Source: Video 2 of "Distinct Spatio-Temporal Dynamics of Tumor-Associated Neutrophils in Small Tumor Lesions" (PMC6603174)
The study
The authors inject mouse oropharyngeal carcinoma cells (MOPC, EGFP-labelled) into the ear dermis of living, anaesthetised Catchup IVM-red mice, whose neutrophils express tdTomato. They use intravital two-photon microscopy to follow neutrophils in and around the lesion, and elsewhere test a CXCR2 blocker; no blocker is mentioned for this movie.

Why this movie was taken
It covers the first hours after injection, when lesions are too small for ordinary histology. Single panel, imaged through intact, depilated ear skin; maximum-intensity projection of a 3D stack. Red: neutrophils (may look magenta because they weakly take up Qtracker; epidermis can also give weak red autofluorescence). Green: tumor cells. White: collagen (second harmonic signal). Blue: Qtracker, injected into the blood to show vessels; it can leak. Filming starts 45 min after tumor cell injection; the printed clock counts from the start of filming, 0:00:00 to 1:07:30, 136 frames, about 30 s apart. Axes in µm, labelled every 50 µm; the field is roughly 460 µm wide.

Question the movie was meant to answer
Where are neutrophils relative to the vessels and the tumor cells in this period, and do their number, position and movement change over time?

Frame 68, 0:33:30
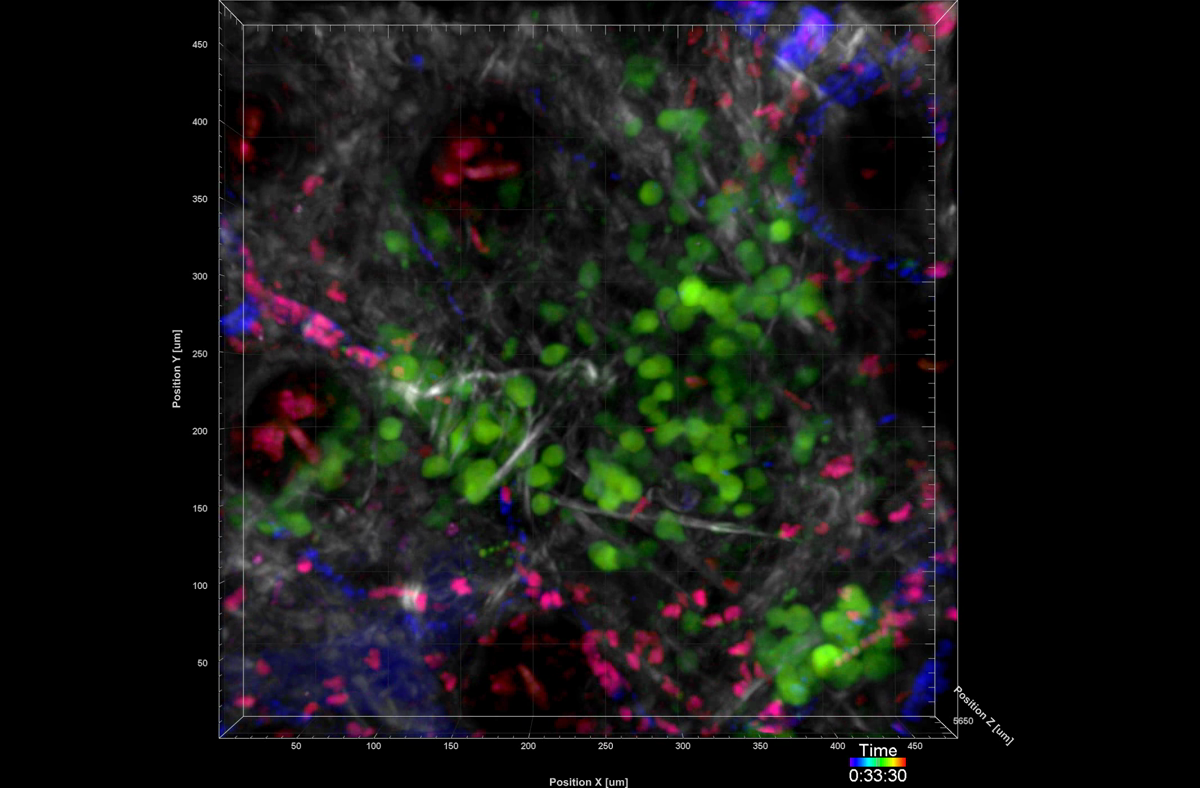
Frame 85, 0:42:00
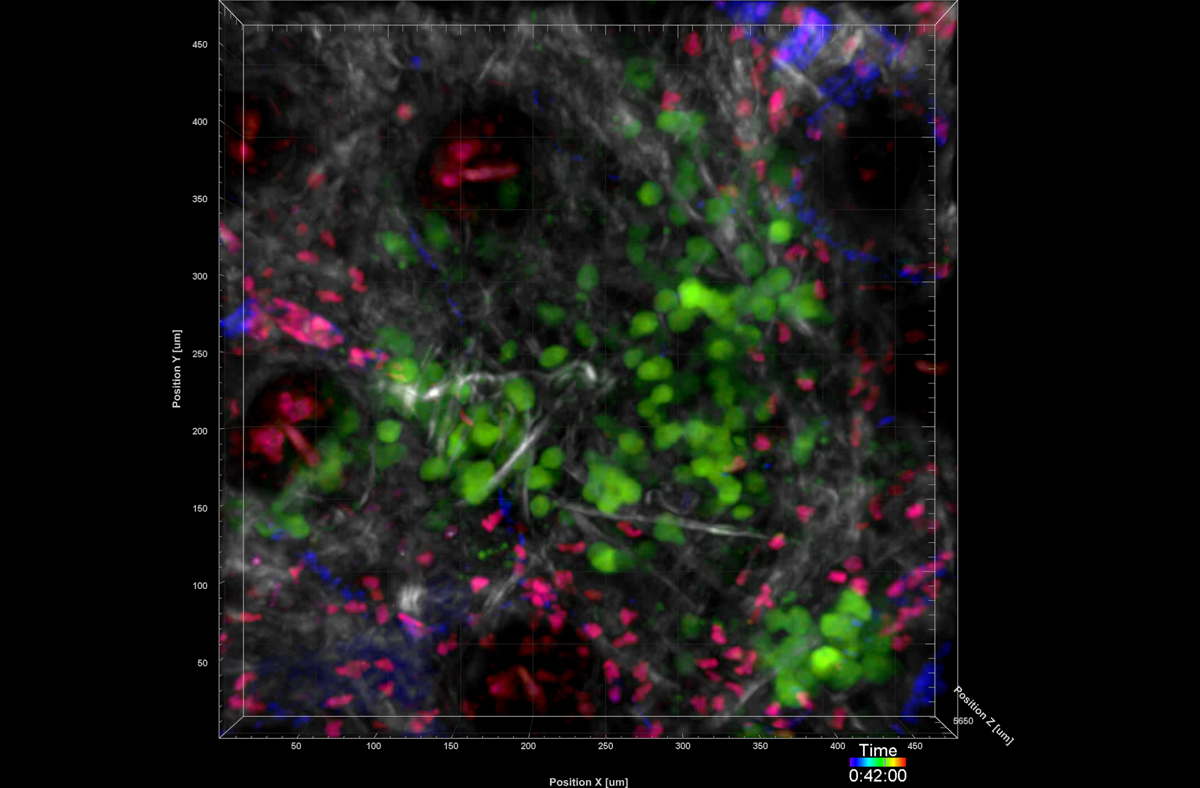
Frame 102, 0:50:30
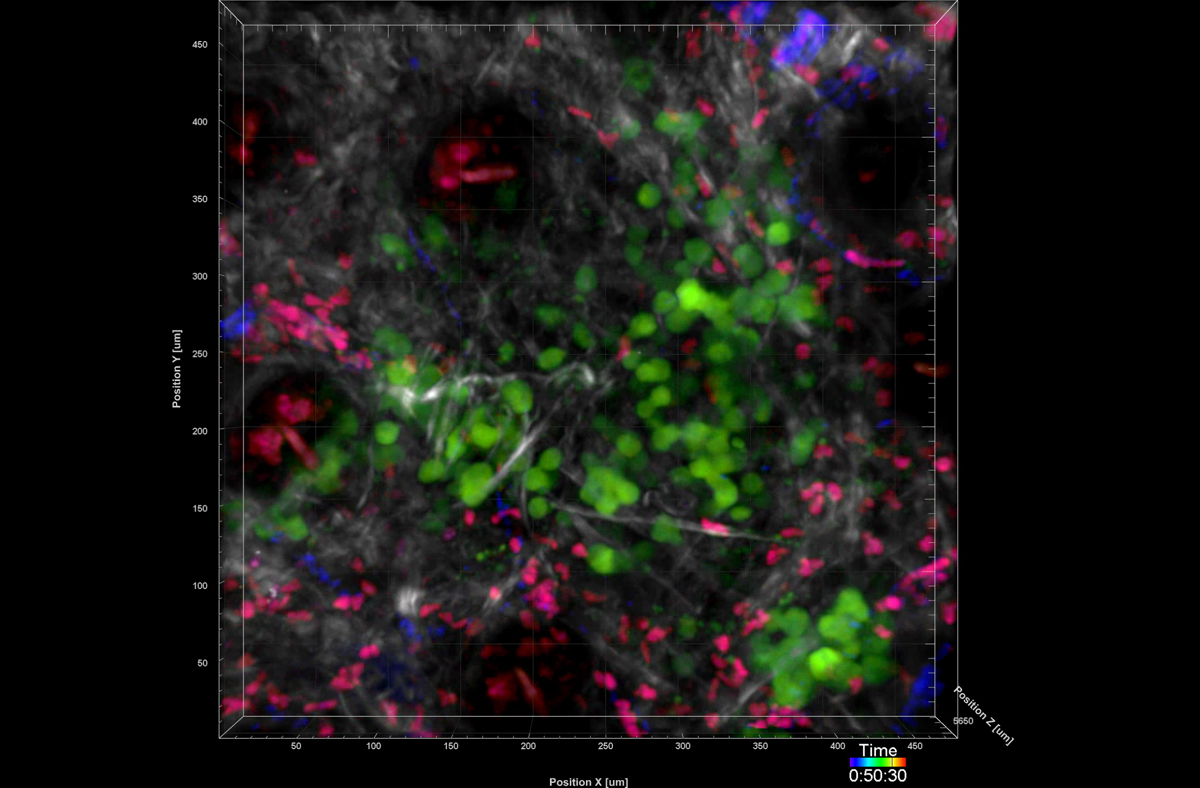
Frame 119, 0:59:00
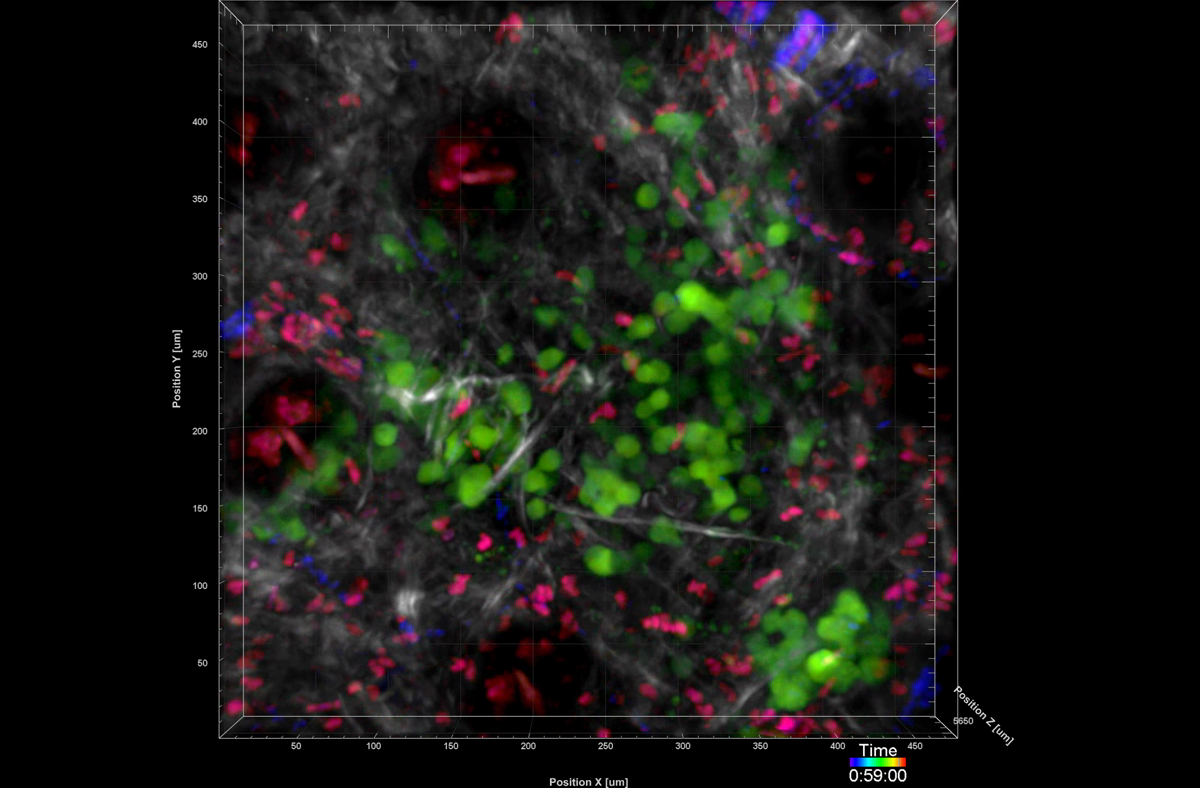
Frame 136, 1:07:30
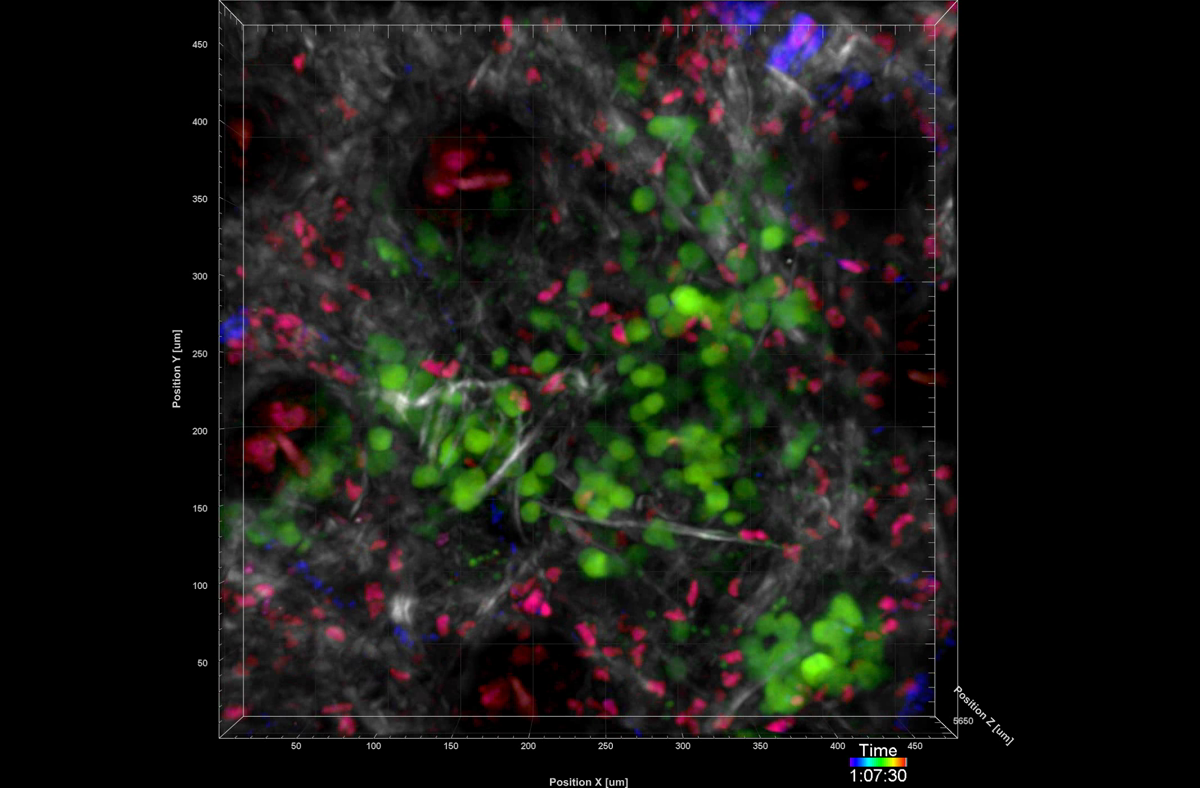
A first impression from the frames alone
Strings of neutrophils keep passing in pulses late in the movie, sometimes minutes apart. The row over the small cluster refills near 0:43:00, 0:46:30, 0:49:30 and 0:52:00, then again near 1:01:00 and 1:06:00. Beside the lower follicle, a compact string is present at 0:50:00 and mostly gone in the next frame, 30 s later. Early strings in the branch toward the main mass were also about 3 min apart (0:04:00 and 0:07:00). Such loss within 30 s is too fast for many cells to crawl through the wall together, so it probably reports blood-borne movement. Intermittent perfusion, arteriolar vasomotion or release of a temporary plug could deliver neutrophils in bursts and set where they adhere. The near-regular spacing is suggestive only, with few events and 30 s sampling.

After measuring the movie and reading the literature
Neutrophils pass in irregular bursts through lesion vessels
In a skin vessel crossing a newly injected tumor cell cluster, groups of neutrophils appeared and vanished between pictures taken 30 seconds apart on at least 14 occasions, which fits cells carried or rolled along by blood, but the bursts showed no rhythm, did not match those in a second vessel and did not visibly leave more cells behind.

What cannot be tested comes first: with one stack per 30 s there is no flow speed, direction, red-cell flux or diameter, so the cause of the bursts is open. The tests for rhythm, for a match between vessels, for excess clustering and for extra adhered cells all came out negative.

The bursts themselves are real. In the vessel crossing the small tumor cluster, 6 of 6 times named by the reader are single-frame rises of more than one cell in one 50 um window. They are 6 of 14 such rises there, and only 4 of the 14 exceed two cells. Seven tissue windows, where neutrophils crawl, gave one rise in all. Keyframes, repeated frames and drift do not explain them. The lower-follicle string at frame 101 is real but partly made of adherent cells that stay.

The best reading is slow, blood-borne rolling with brief arrests, about 75%. Clearing the segment in 30 s implies roughly ten times the median speed of tissue neutrophils (Fig. 2F). Video 5, labelled by the authors as rolling and adhesion, shows the same: 70 rises over 9 vessel windows, none in 11 control windows, though those hold few cells. Rolling is inferred, not seen.

'Late' is partly right: 10 rises in the last 47 frames against 4 in the 85 before, P=0.006, but P=0.085 in the neighbouring window, and late bursts are easier to see because fewer cells adhere. 'Near-regular' is not supported: late intervals run from 2 to 8 frames, P=0.19, where 3-7-frame jitter would usually have been found if every event was caught. Three of 6 lower-follicle rises fall near one in the cluster vessel, 2.7 expected. After six bursts, cell number was higher in 3 and lower in 3.

'String' also needs care. A rolling cell may be drawn several times in one projected stack; 1 of 5 measured strings looks like that, 4 of 5 need more than one cell. Counts do not exceed independent passage. Plug release has one good example, Video 5 frames 108-111, and no overall correlation.

I viewed all three figures and the one supplement document. The paper mentions trafficking and rolling for Video 5 and, in what I read, describes no bursts. Rolling and clustered neutrophils in ear venules are known. What is left is an irregular time course of a familiar event, in two movies.

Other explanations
1. One or a few rolling cells drawn several times as the stack steps in depth: about 40% as a contributor, compatible with the main explanation; z-step not found. FOR: 1 of 5 strings measured (frame 94) is straight, spacings 6.9, 7.0, 12.6, 6.3 um, sideways spread 0.5 um. AGAINST as the whole story: 4 of 5 (87, 100, 101, 117) are irregular, spacing CV 0.51-0.63, sideways spread 3-7 um.
2. Temporary plug and release: about 15%. FOR: one clear case, Video 5 frames 108-111. AGAINST: plug and downstream areas uncorrelated at lags -3 to +3 frames (-0.10 to 0.17; shuffle 95% -0.22 to 0.19).
3. Arteriolar vasomotion or rhythmic perfusion: about 5%. AGAINST: no regular spacing with adequate power under full detection, and no match between vessels. Irregular perfusion changes remain untested.
4. Crawling or joint passage through the wall: <5% for frames 87, 94, 100; plausible for part of the frame 101-102 change.
5. Focus jump, codec or drift: <5%; 1 control transient in 7 windows.

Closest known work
NEAREST, opened in part: PMC6603174 (source): same vessels and cells; names rolling, adhesion and vascular trafficking in the companion movie; no time course of bursts. Left as new: the irregular, one-frame burst time course.
PMC7700516 (opened in part): rolling, adherent and clustered neutrophils (leukostasis) in mouse ear-lobe venules; diabetes, no tumor cells, no bursts in the passages read.
PMC8089477 (opened in part): intravascular neutrophil clusters grow as circulating cells stop; lung after E. coli, no passing trains in the passages read.
Abstracts only: PMC2365620 (rolling to exit steps, cheek pouch); PMC5098908 and PMC3919751 (slow rolling); PMC12340613 (capillary stalls, brain); PMC6345695 (rhythmic arteriolar diameter, hamster muscle).

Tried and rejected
Kymographs of four vessels; spectrum with positive controls; transient count with tissue controls; interval test with power; synchrony; before/after adhesion; bead spacing; plug-to-train lag. My first report said the bursts were not specifically late; the transient count shows more late ones, so that was narrowed. It also left loose regularity open; the 10-event test now speaks against it. The first Video 5 upstream/downstream count was discarded because its threshold missed dim cells. Upper-right vessel was not put through the transient count.

